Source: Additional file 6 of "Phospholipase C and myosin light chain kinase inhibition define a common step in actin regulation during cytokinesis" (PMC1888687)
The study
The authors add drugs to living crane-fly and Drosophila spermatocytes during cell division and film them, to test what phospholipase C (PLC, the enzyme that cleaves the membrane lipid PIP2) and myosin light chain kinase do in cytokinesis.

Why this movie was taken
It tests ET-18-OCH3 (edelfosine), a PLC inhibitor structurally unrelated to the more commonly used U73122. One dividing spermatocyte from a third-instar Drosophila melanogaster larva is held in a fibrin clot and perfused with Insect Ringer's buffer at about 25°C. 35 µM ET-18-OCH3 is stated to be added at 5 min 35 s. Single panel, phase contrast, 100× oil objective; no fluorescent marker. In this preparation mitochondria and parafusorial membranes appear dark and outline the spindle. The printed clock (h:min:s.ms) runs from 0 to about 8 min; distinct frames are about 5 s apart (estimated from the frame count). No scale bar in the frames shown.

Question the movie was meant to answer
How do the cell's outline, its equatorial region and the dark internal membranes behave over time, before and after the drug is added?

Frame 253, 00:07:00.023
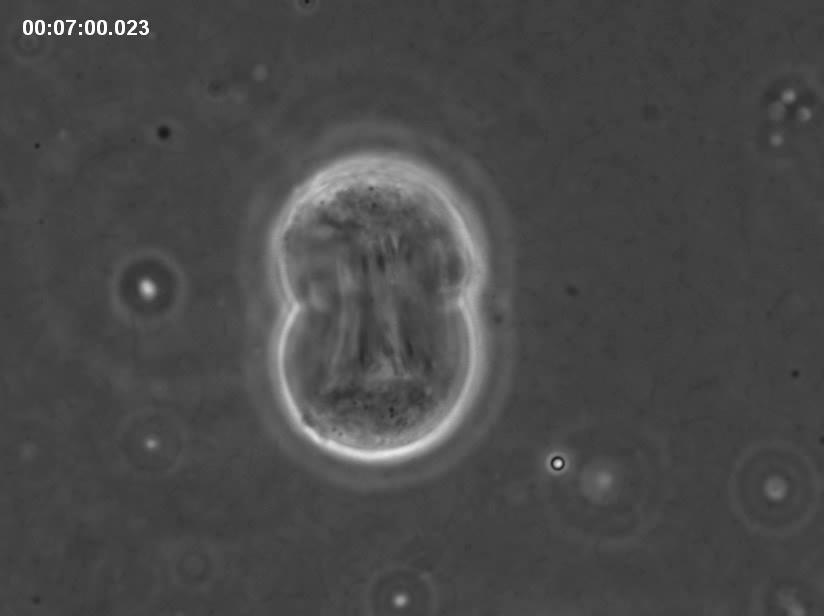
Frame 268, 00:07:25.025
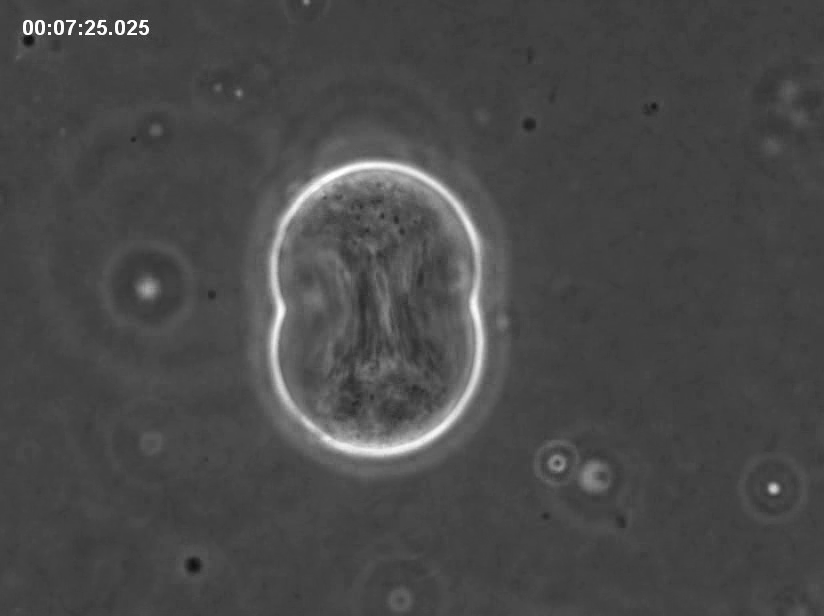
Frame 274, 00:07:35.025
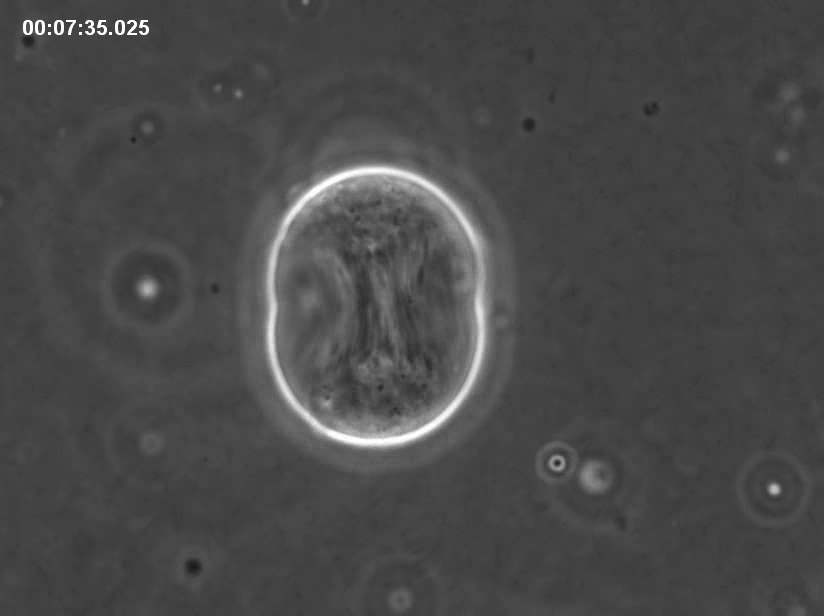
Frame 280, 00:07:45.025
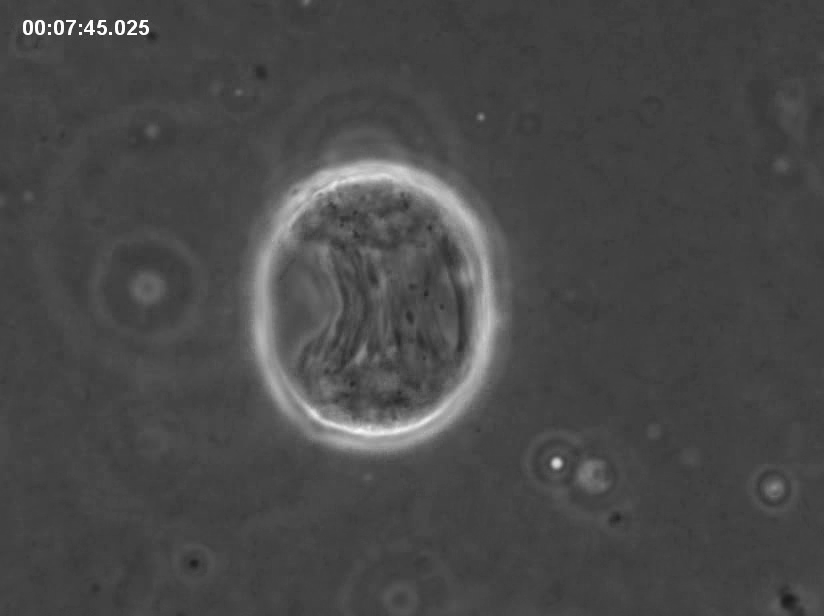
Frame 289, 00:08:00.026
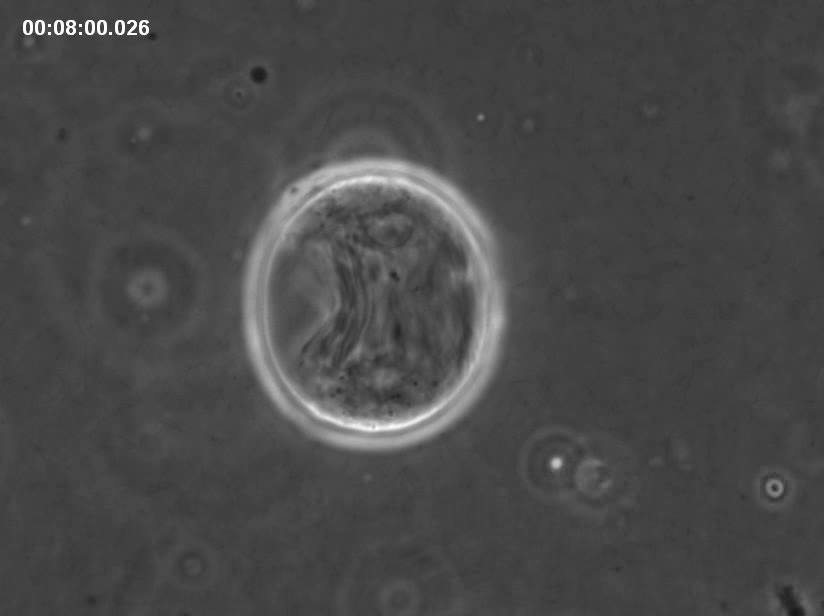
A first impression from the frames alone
Phase-bright patches stay inside the equator while the membrane moves outward: possible detached ring or furrow remnant. Frames: from about 6:50 a pale patch lies inside each furrow tip. Through 7:15-7:35 the patch on the bowed side seems to hold its position while the notch beside it moves out, so the gap between them widens slightly. The opposite patch roughly follows the cortex and a pale spot is still there at 7:45-8:00, after the notch has gone. The notes do not describe these patches. Known from other work: PIP2 and its binding proteins help couple the ring to the membrane. Inference: part of the ring, or folded furrow membrane, may remain inside after losing its attachment, which would favour anchorage failure over simple loss of myosin activity. Alternatives: the furrow surface above or below the plane seen out of focus, or cytoplasm cleared of organelles. The gap is an eyeball estimate and the focus drifts.

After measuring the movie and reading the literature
Pale furrow spot lags; cause untested, pinch known
In one drug-treated fly sperm-precursor cell, one pale spot inside the reopening cleavage furrow lags slightly behind the outward-moving edge; what the spot is cannot be told from this movie, and the clearer effect, internal membranes staying pinched after the edge relaxes, is already described or pictured in the source paper.

What cannot be settled comes first: the depth and composition of the pale patch are untested. This is one cell in one focal plane without markers, and I had no calls left for more tests.

The first reader saw pale patches on both sides of the equator staying behind as the furrow regressed after ET-18-OCH3, and wondered whether a contractile ring had come loose. One of the two is confirmed. The left patch stands several times above background. In frames 259-277 the notch moves out 15.8 px and the patch 10.0 px, so the gap grows 5.8 px, roughly 0.6 um. It lags; it does not hold still. An 11-px gap jump at 256-259 is a refocus. It condenses earlier from a pale band joined to the notch (frames 217-238). A weak pre-drug maximum appears in only 2 of 10 sampled frames, one at the window border. The right patch cannot be separated from the rim until a later plane change.

My best guess is out-of-focus furrow surface (about 55%). Against it, the patch survives more than one focus and lags at roughly steady focus. Clear cytoplasm or internal membrane is next (30%); a ring remnant about 10%.

No comparable patch was seen by eye in the two other cells that regress fully, S4 and S5. A broader effect does repeat: internal strands stay pinched or bowed while the outline relaxes in 3 of 3 PLC-inhibited cells viewed. In S5 (same drug, crane-fly) the internal apex moves 27 px inward while the membrane, read at a nearby column with about 5 px scatter, moves 25 px outward. In S4 (U73122, Drosophila) a cusp stays near the old notch. The ML-7 cell shows no sharp cusp, but regression is brief and partial; the NEM and control cells do not regress fully. Dependence on PLC is therefore untested here.

The broader effect is not new: the text reports it for U73122 in Drosophila, and Fig. 3A pictures it for ET-18 in crane-fly. Fixed cells lose equatorial phospho-Sqh and F-actin, with phospho-Sqh left on the membranes, which argues against an intact detached actomyosin ring. Ring dissociation with regression is reported in this cell type after COPII depletion, and Syndapin links PIP2 and anillin.

Verdict: a small lag of one patch is real; its cause cannot be told; ring detachment is possible but not favoured. Left as new: little beyond that lag.

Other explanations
(a) Organelle-poor cytoplasm or internal membrane with refractile borders (about 30%). For: a clear pocket enlarges beside bowed strands, as in S4. Against: darker cytoplasm separates patch and strands in 259-277. Untested. (b) Detached ring or folded furrow membrane (about 10%). For: in S5 an internal apex moves inward while the membrane moves out; in S4 a cusp stays near the old notch. Against: phospho-Sqh and F-actin are no longer evident at the equator in fixed treated cells and phospho-Sqh stays with mitochondria and parafusorial membranes (Fig. 7); the patch here moves OUTWARD, opposite to the S5 apex; 0 of 2 regressing PLC-inhibited cells show a comparable patch. Elastic or viscous memory of the spindle-membrane array, or myosin on those membranes, would also keep strands pinched. (c) Debris outside the cell or other (about 5%). Pixel noise or compression alone is unlikely given contrast and persistence.

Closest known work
PMC1888687 (opened; source) is nearest for the strong effect: internal constriction persists after regression with U73122; it does not describe patches or test detachment. PMC11050551 (opened, passages) is nearest for the reading: after COPII depletion in Drosophila male meiosis, myosin II, F-actin, anillin and septin1 dissociate from the plasma membrane at about the time of regression; differs by genetic depletion and ring markers. PMC3758542 (opened, passages): Syndapin colocalises with PI(4,5)P2, binds anillin; mutant furrows often regress. Left as new: only the small lag of one unidentified patch, and px measurements of an S5 pinch already pictured. PMC7575755, PMC8870657, PMC6726632: search result only, not opened.

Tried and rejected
Unconstrained brightest-spot search jumped to strand edges; replaced by seeded tracking. Right-patch gap pinned to window edge, discarded. Debris centroid as focus index failed. Strand edge before 259 locked on the rim flank (x=300), unusable; 357-359 at 259-277. Kymographs cross focus jumps, used qualitatively. S5 tracker: small jumps (apex x 191 to 186 at frames 127-130; 186 to 182 at 154-151), membrane edge scatter about 5 px (185 at 169, 180 at 172), and the membrane was read at a fixed column x~198, not at the apex x. Not run: same patch detector on S4 and S5; z-depth (impossible); S3 and S7 not opened (limit of five).

